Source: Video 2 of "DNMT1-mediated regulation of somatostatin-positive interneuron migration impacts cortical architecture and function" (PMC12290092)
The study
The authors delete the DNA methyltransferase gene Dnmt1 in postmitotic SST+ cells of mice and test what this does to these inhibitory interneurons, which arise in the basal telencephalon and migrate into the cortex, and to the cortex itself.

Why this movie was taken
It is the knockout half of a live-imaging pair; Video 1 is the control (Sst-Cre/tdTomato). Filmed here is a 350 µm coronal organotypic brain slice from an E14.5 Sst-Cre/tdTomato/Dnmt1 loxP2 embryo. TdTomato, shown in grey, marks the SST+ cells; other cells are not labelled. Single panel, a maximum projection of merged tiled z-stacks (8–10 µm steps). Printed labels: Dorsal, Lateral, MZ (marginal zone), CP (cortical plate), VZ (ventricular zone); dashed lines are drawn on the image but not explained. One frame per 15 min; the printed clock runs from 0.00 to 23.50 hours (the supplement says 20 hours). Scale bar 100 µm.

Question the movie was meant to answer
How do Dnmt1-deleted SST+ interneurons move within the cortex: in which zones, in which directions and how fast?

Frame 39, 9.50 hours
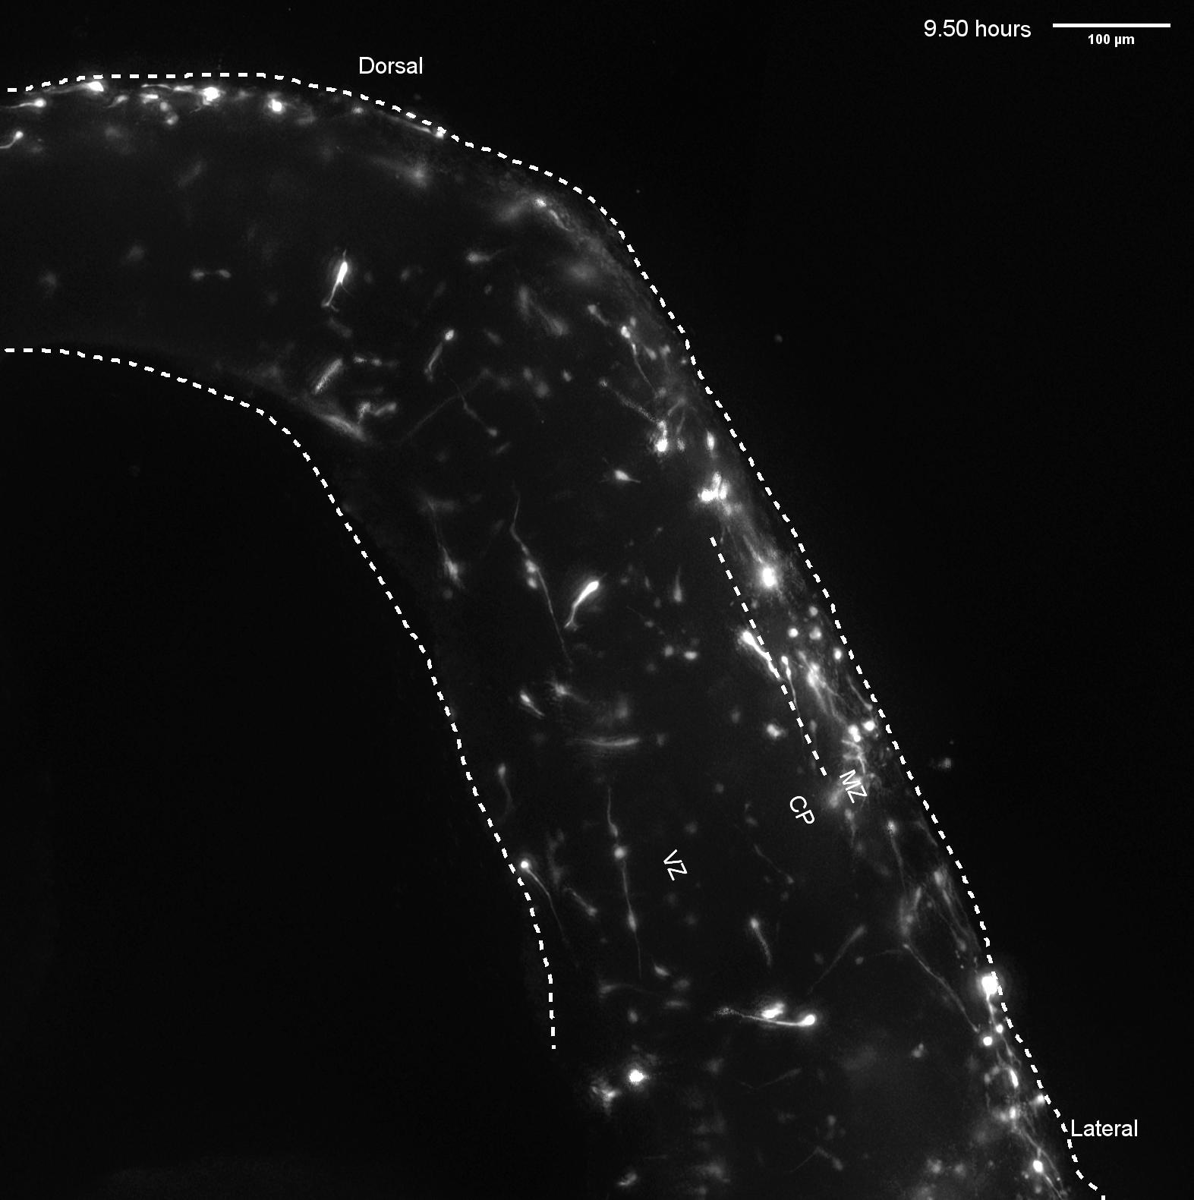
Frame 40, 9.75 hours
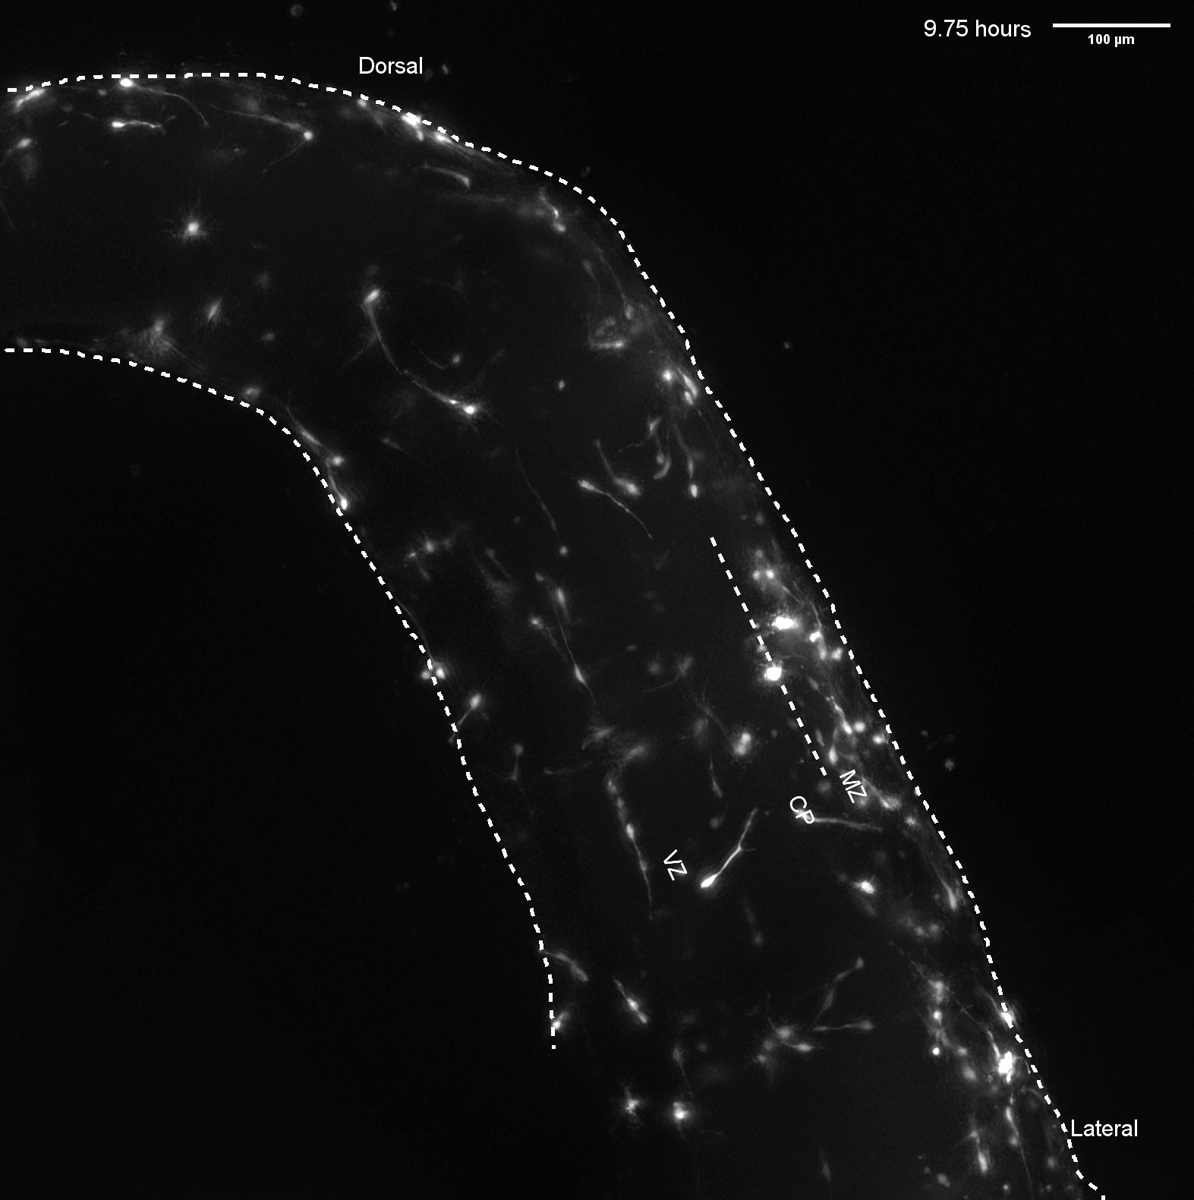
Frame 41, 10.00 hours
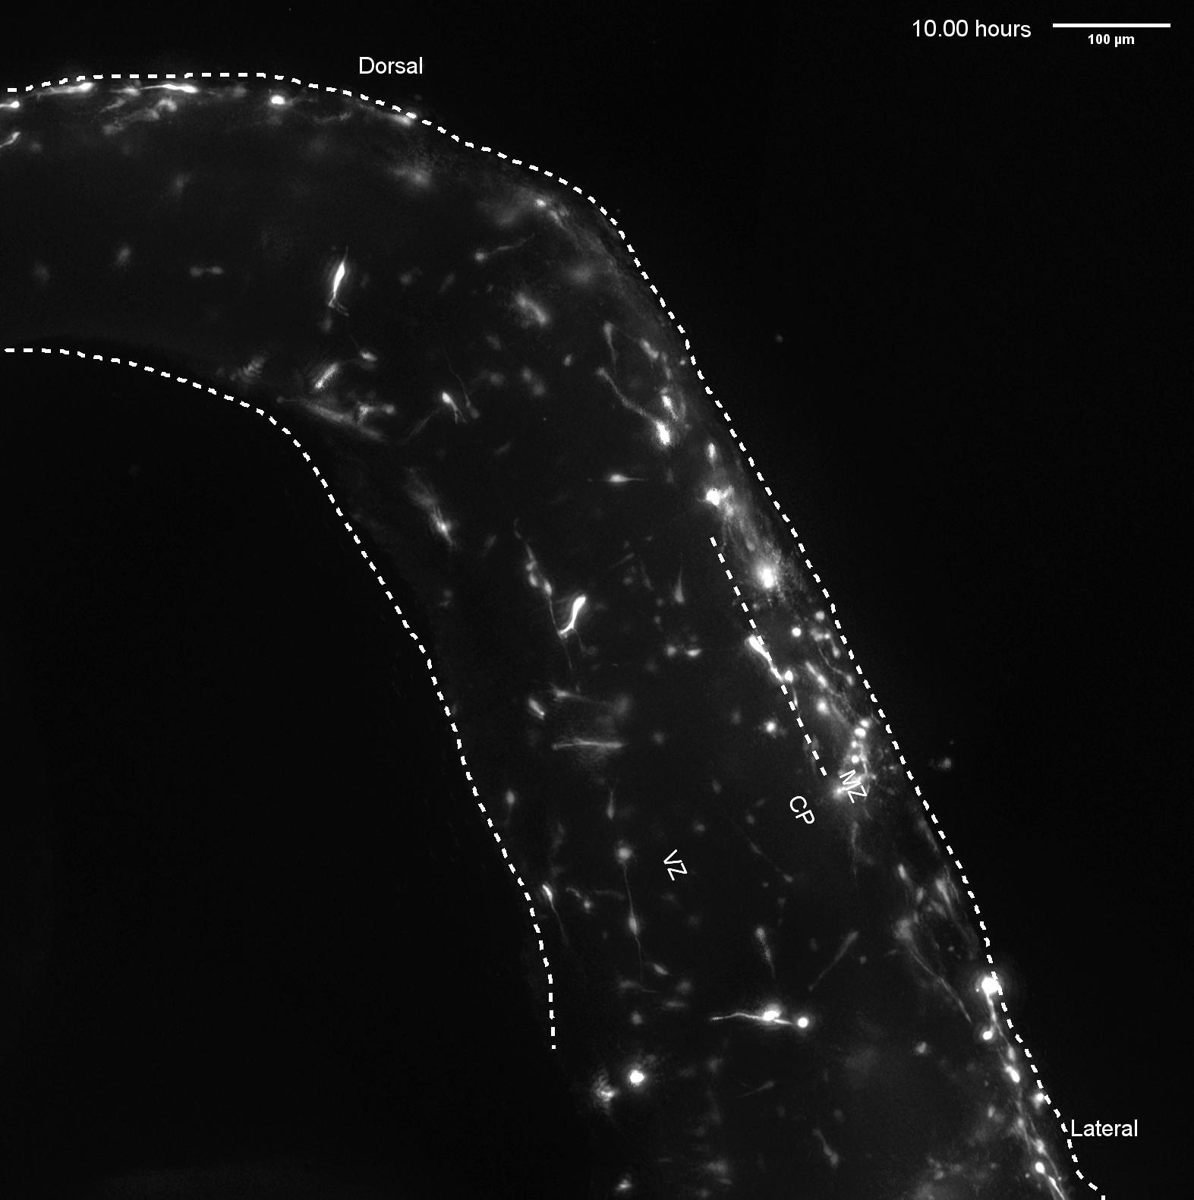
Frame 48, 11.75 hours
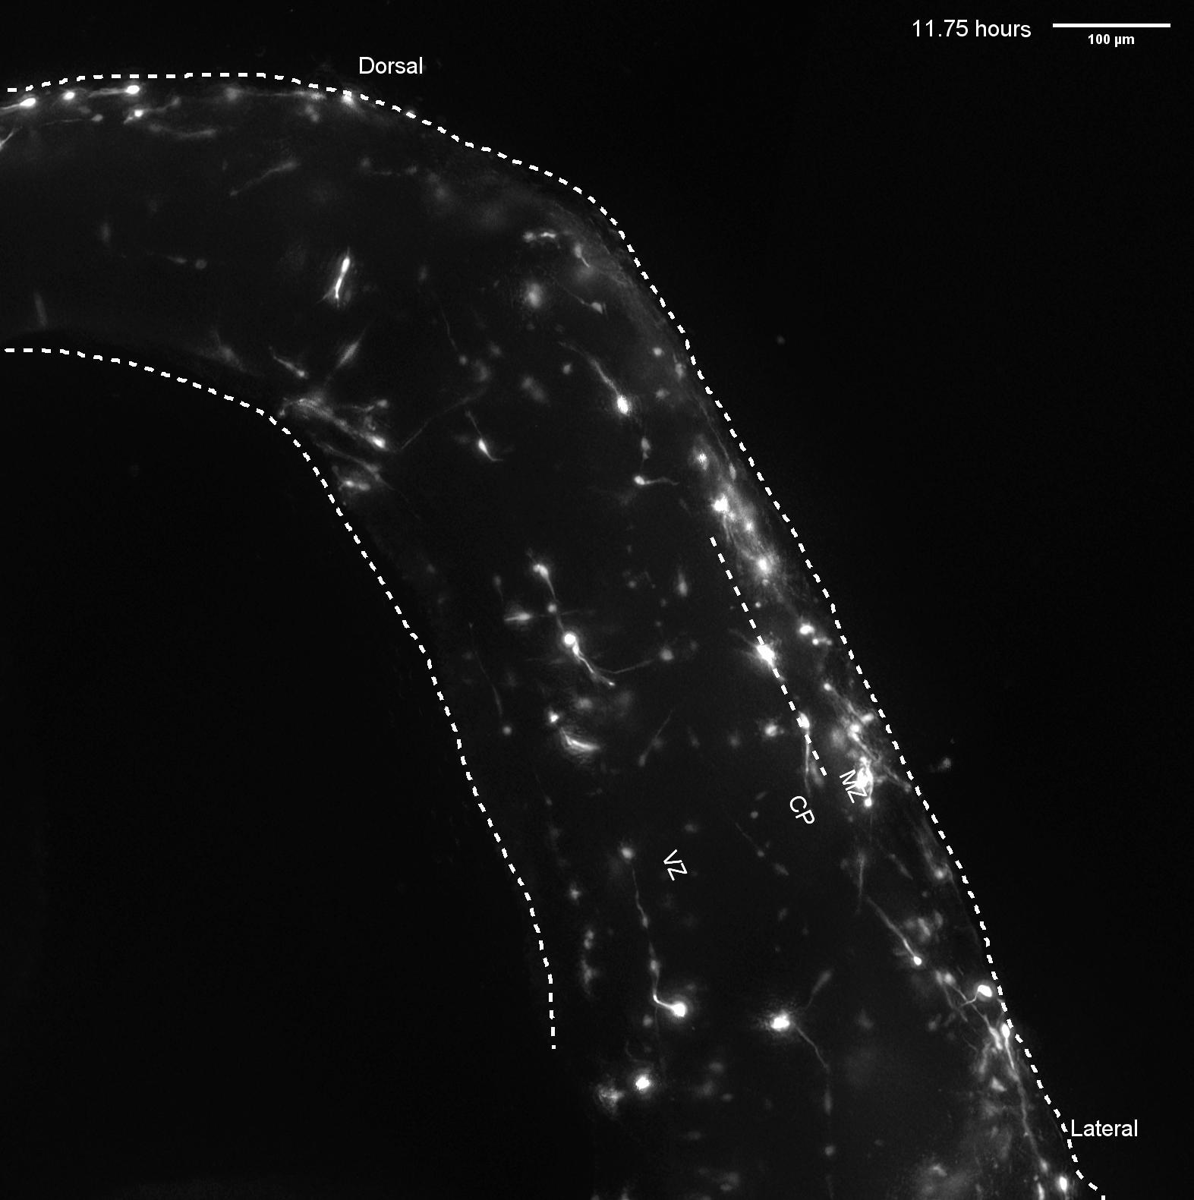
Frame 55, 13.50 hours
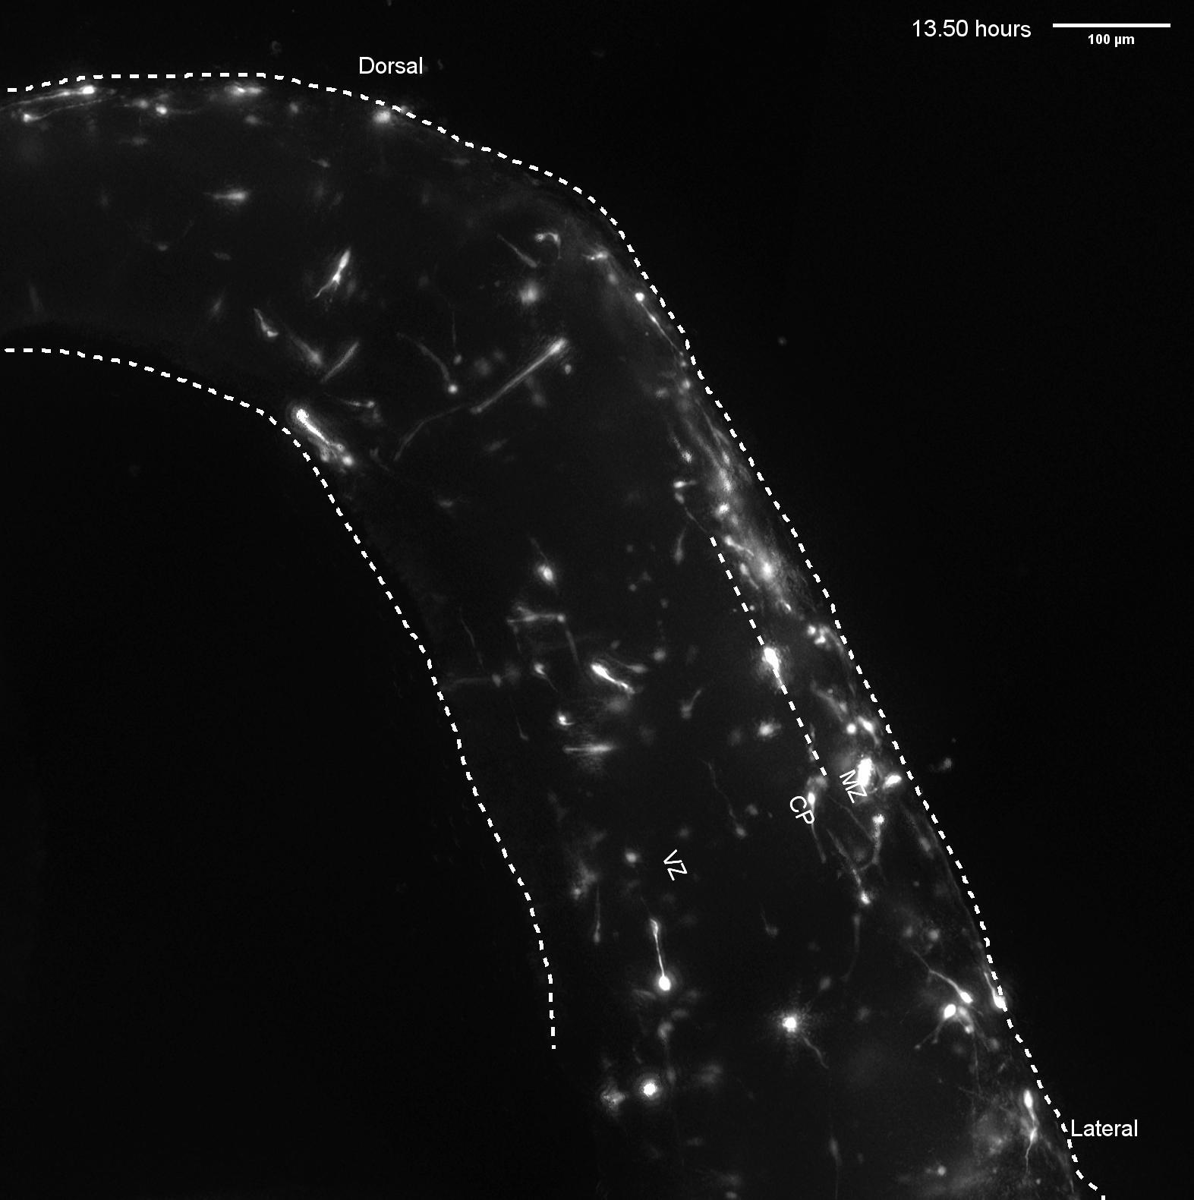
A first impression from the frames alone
Pass-by or relay: the incoming cell may have stopped while the stationary cell was released. Seen: the streamer's soma and process reach a bright body that had hardly moved for about 10 hours. At 10.5 hours two bodies lie side by side, and then one leaves toward the ventricle. My notes read this as the streamer slipping past. The positions fit a swap at least as well: each body would shift only about 25 µm, against roughly 50 µm for a pass in the same half-hour. In that case contact would have set a resting SST+ cell moving while the arriving cell stopped, a contact-dependent stop/start not in my notes. The body left behind then grows a lateral process and changes behaviour, as expected if it were a different cell or had responded to contact. Contact responses between migrating interneurons are plausible from other work. Identity here is my inference, and it changes the movie's most prominent track.

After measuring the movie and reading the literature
Migrating cell slips past a parked cell group
In the one encounter examined in a mouse brain slice, a travelling inhibitory nerve cell most likely slid past a bright parked body rather than stopping there and setting another cell moving, because its long front arm already reached beyond the parked body before its own cell body went by.

The question was whether a migrating SST+ cell in the deep lateral wall slipped past a parked bright body, or stopped there while a parked cell was set free. What could not be tested comes first: without z-stacks depth and true contact are unknown, and no valid statistical test of contact-linked starts was achieved. An automatic screen gave more starts near movers in both movies (KO 10 of 31 pairs against 38 of 202 control blocks; control 4 of 15 against 16 of 249), but it swaps identities at close approach, including in this very event.

The encounter itself is real (1 of 1). A bright cell with a long leading process reaches the parked body, and at 10.5 h two bodies lie side by side before one leaves toward the ventricle. Soma positions alone are ambiguous: a swap needs two moves of about 27 um, a pass one of 54.6 um.

The leading process favours a pass. By frame 38 it already crosses the parked body and shows on the far side, its soma still to the right. Its end is further on in each of frames 41, 42 and 43, and the departing cell carries it. A swap would need one process of about 78 um to vanish and a similar one to appear on the same line within half an hour. The parked body keeps its place to 0.6 um.

Some measurements go the other way. The incoming cell had slowed to 4.8 um in the preceding half-hour. The left-behind body is somewhat brighter than the parked one was, though saturated. It also grows a thin process from about frames 42-44. Whether the passage caused that is untested: one event, and the group bore processes at the start too.

Two facts qualify the scene. Frame 40 is a copy of frame 87 under the wrong clock. The parked 'cell' is probably a small group.

In the control movie, around one parked body, one cell moves slowly beside it and another arrives and stays; no release was seen. An earlier encounter at the KO group is unresolved.

The paper scores speed, direction and zone, not encounters. Nearest is PMC1950908, where interneurons mostly continue past radial glia. For this one event pass-by is about 92% likely; the relay is not supported.

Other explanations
1) Contact relay/swap (about 5%). For: shorter moves (27.6 and 27.0 um), linker result, brightness rise of the left-behind body and its new process. Against: the incoming cell would have to lose a ~78 um process within about 30 min while the parked cell gained one of similar length on the same line, and then stop within 0.6 um of the old parked position.
2) One member of a parked group left while the streamer joined it (about 3%). For: the body probably holds more than one cell. Against: the same process continuity.
3) Pass-by that also provoked process outgrowth from the parked group (a subset of pass-by, about 8%). For: timing. Against: n=1; the group bore processes at frames 2-8 with no such passage; another small labelled cell lies on the same line, so part of the fibre may be its own.
4) Misplaced frame 40 as the cause of the apparent event: rejected, frames 39, 41, 42 and 43 are in sequence.

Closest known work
Nearest: PMC1950908 (opened by passages): interneurons meeting radial glia mostly continue (73.0% at endfeet, 54.7% at strands), others pause or turn. Same: passing without stopping is ordinary. Differs: partner is glia, not an SST+ cell. Left as new: nothing beyond one passing event.
PMC10538647 (review, opened by passages): cites Lepiemme 2022, first-wave ventral oligodendrocyte precursors repel interneurons by unilateral contact repulsion. Differs: other partner, repulsion, no stop/start exchange. The original was not found in the search.
PMC5847171 (opened by passages): pausing of interneurons is under intrinsic control and asynchronous. Differs: no contact relay.
PMC3236753 (opened by passages): 40.8% of neonatal MZ GABAergic cells were stationary, 59.2% moving; movers beside parked cells are ordinary.
Seen only as search openings: PMC9642031, PMC7642122. No paper describing a contact-triggered swap was found; the search covers titles and abstracts of open papers only.

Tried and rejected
Brightness or area as identity tag: undecided, somata saturate. Automatic encounter screen: run 1 invalid, it took the dashed outline and labels for resting cells. Overlays masked, 22 um radius: KO 1/15 pairs with a start vs 24/215 control blocks, control movie 0/6 vs 8/241; it missed the target event, so it does not count. 36 um radius: found the target, but as a swap; KO 10/31 vs 38/202, control movie 4/15 vs 16/249. These excesses go in the direction of contact-linked starts in both movies and are reported as such, but the screen swaps identities at close approach, pairs had more frames to score a start than blocks, and crowding is unmatched; a valid test was not achieved. Earlier encounter at the same parked group (frames 5-16): a dimmer cell arrives from below and is lost in the glare; a cell leaves upward at frames 14-16 while the bright body stays at (758-762,1001-1006). Pass-by or exchange there is unresolved. Control: an arriving cell reaches the parked body and stays (frames 54-80), so arrest on arrival can occur.

